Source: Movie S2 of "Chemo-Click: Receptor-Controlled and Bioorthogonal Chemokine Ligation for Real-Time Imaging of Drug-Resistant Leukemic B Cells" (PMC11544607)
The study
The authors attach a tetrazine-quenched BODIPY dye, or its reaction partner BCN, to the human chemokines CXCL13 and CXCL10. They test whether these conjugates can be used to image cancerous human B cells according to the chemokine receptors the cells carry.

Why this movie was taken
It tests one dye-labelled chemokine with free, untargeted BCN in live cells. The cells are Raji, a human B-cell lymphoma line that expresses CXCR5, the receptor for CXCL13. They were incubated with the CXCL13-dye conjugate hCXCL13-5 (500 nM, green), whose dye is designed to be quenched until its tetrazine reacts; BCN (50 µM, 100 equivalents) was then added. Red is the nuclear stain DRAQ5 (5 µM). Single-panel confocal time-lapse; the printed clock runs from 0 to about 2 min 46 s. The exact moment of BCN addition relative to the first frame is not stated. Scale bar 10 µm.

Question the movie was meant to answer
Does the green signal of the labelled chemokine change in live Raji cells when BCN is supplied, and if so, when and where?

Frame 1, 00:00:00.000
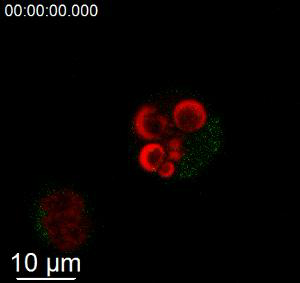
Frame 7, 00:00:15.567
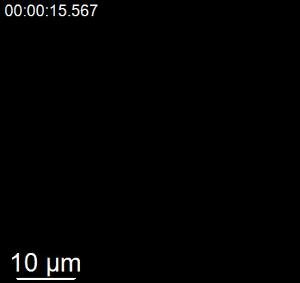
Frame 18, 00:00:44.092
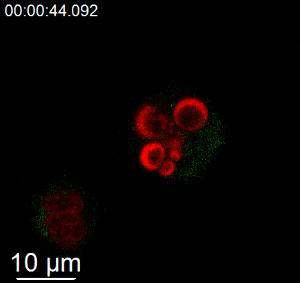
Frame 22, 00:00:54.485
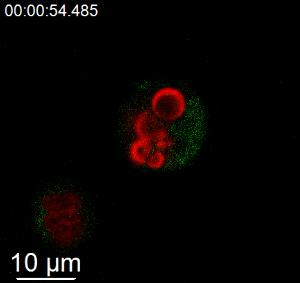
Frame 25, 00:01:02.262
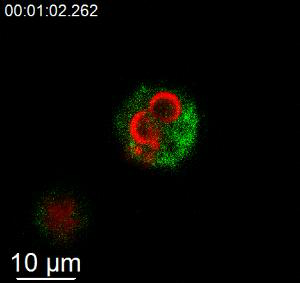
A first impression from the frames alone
The two cells start with comparable local haze but turn on by very different factors. Before turn-on, the intact cell's cytoplasmic cap and the apoptotic cell's crescent are of roughly similar local faintness. After turn-on the crescent rises about tenfold, while the intact cell's haze rises only about fourfold. If the starting haze were a fixed residual fluorescence of quenched hCXCL13-5, both cells should rise by about the same factor, however much probe each held. The unequal factors suggest that the haze is partly autofluorescence, that part of the intact cell's probe had already lost its tetrazine, or that brightening depends on the local environment. This qualifies my summary's view that the apoptotic cell simply holds more probe. The intact cell is sampled through a changing, probably off-centre section and its values are low, so its factor is uncertain.

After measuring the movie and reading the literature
Background glow can explain two cells' unequal brightening
In this one movie a dying lymphoma cell brightens about sevenfold and one intact neighbour about twofold when the dye is switched on; natural background glow plus different amounts of dye is the simplest, but untested, explanation.

The deciding tests cannot be run here: there is no unlabelled cell, no cell with fully activated probe and no z-stack, and the comparison is one apoptotic cell against one intact cell. What follows explains two cells, not healthy and dying B cells in general.

The unequal brightening is real. The apoptotic crescent rises 6.9-fold, the intact cell's perinuclear ring 2.3-fold and its brighter cap 1.6-1.9-fold. Tenfold and fourfold are rough. The starting levels agree at their brightest spots but differ 1.4- to 2.8-fold as regional means. Focus shifts during turn-on, yet after the intact nucleus regains its section the gap persists, 5.8-fold against 2.0-fold. Comparing places with equal starting green, the apoptotic cell ends 3.4-5.6 times brighter in 6 of 6 brightness bins.

But one factor per cell is a poor description. Inside the apoptotic cell five sectors range from 3.9- to 12.2-fold, and in both cells faint places rise by larger factors than bright ones. That is what a fixed glow beneath the probe signal would give. The paper's controls point the same way: Raji cells with hCXCL13-5 alone overlap unstained cells (Fig. S17), and a cell with neither reagent shows faint green (Fig. 3d).

Some results go against the simplest form. Fig. 4b shows a small signal from hCXCL13-5 alone, so some haze is probe. A uniform floor of 5.4 units would give both cells 9.5-fold, close to the conjugate's roughly tenfold rise on a gel, but 1 of 5 apoptotic sectors and the intact cell's right side begin below it. The glow must be uneven, or that agreement is chance.

So the reader's autofluorescence suggestion is supported but not proved. Tetrazine loss and local environment are chemically possible and untested. The further conclusion, that unequal factors weaken the 'more probe' view, does not follow: with background present, the rise is a better guide than the ratio, and it is 9-14.5 times larger in the apoptotic crescent. Greater probe content is itself inferred; depth and thickness also matter.

Nor can it be tied to dying. Labelled Raji cells ordinarily spread about tenfold (Fig. S9), and a third cell of unknown state is bright. Chemokines do bind apoptotic cells through phosphatidylserine (PMC8213124), but I found no CXCL13 test there. None of the 3 other movies repeats the design. This is a useful caution about fold-change, and ordinary.

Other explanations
Tetrazine already lost from part of the intact cell's probe (about 9%). For: the cap rises least (1.6-1.9-fold); superoxide can switch on tetrazine-quenched dyes (PMC10014963); Fig. 4b has a small signal without BCN. Against: S17 shows almost no population shift; baseline is steady. This movie cannot separate it from autofluorescence.
Environment-dependent brightness (about 8%). For: factors vary within one cell, 3.9-12.2; related dyes are moderately environment sensitive (PMC11077493). Against: the factor follows the starting level in both cells, and a floor is enough. Not tested directly.
Slower/incomplete BCN entry (about 3%). For: intact cell lags slightly at frames 24-27. Against: overlapping curves and plateau. Permanently blocked probe is not excluded.
Optics/display alone (about 5%). For: focus shifts at turn-on, black level is clipped, regions change the factor. Against: gap survives restored section, and 6 of 6 matched-baseline bins separate, which one shared display curve cannot do. Different depth or thickness of the two cells is not excluded.

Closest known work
Nearest: PMC11544607 (source, opened): autofluorescence level, single-reagent controls and broad uptake shown. Left unreported: unequal factors in one apoptotic and one intact cell.
PMC8213124 (opened): chemokines such as CXCL11 and CCL11 bind apoptotic/necrotic cells via phosphatidylserine, and CXCL11 also via glycosaminoglycans. Same: more chemokine on dying cells. Differs: surface binding, CHO cells and thymocytes; I found no CXCL13 test on apoptotic cells in the passages read.
PMC10014963 (opened): superoxide destroys tetrazine and switches on dyes; other probes.
PMC11077493 (opened): BODIPY/NBD-tetrazines, up to 193-fold with BCN, environment sensitive; no cell comparison in passages read.
PMC7175155 (abstract only): autofluorescence as a limit to tetrazine probes.

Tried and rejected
A single uniform floor of 5.4 units: rejected as literal. Defocus alone: rejected by section-recovered frames. Saturation: at most 7 pixels. Late BCN arrival: curves nearly overlap. First masks with scale-bar text: replaced. Linear sector fits: intact 1.45x + 6.0, r 0.76, ten correlated sectors; apoptotic 1.8x + 53.5, r 0.56, only five sectors; both have a large offset, neither carries weight alone. S3/S4 as replicates: wrong order of addition. First script: missing module.

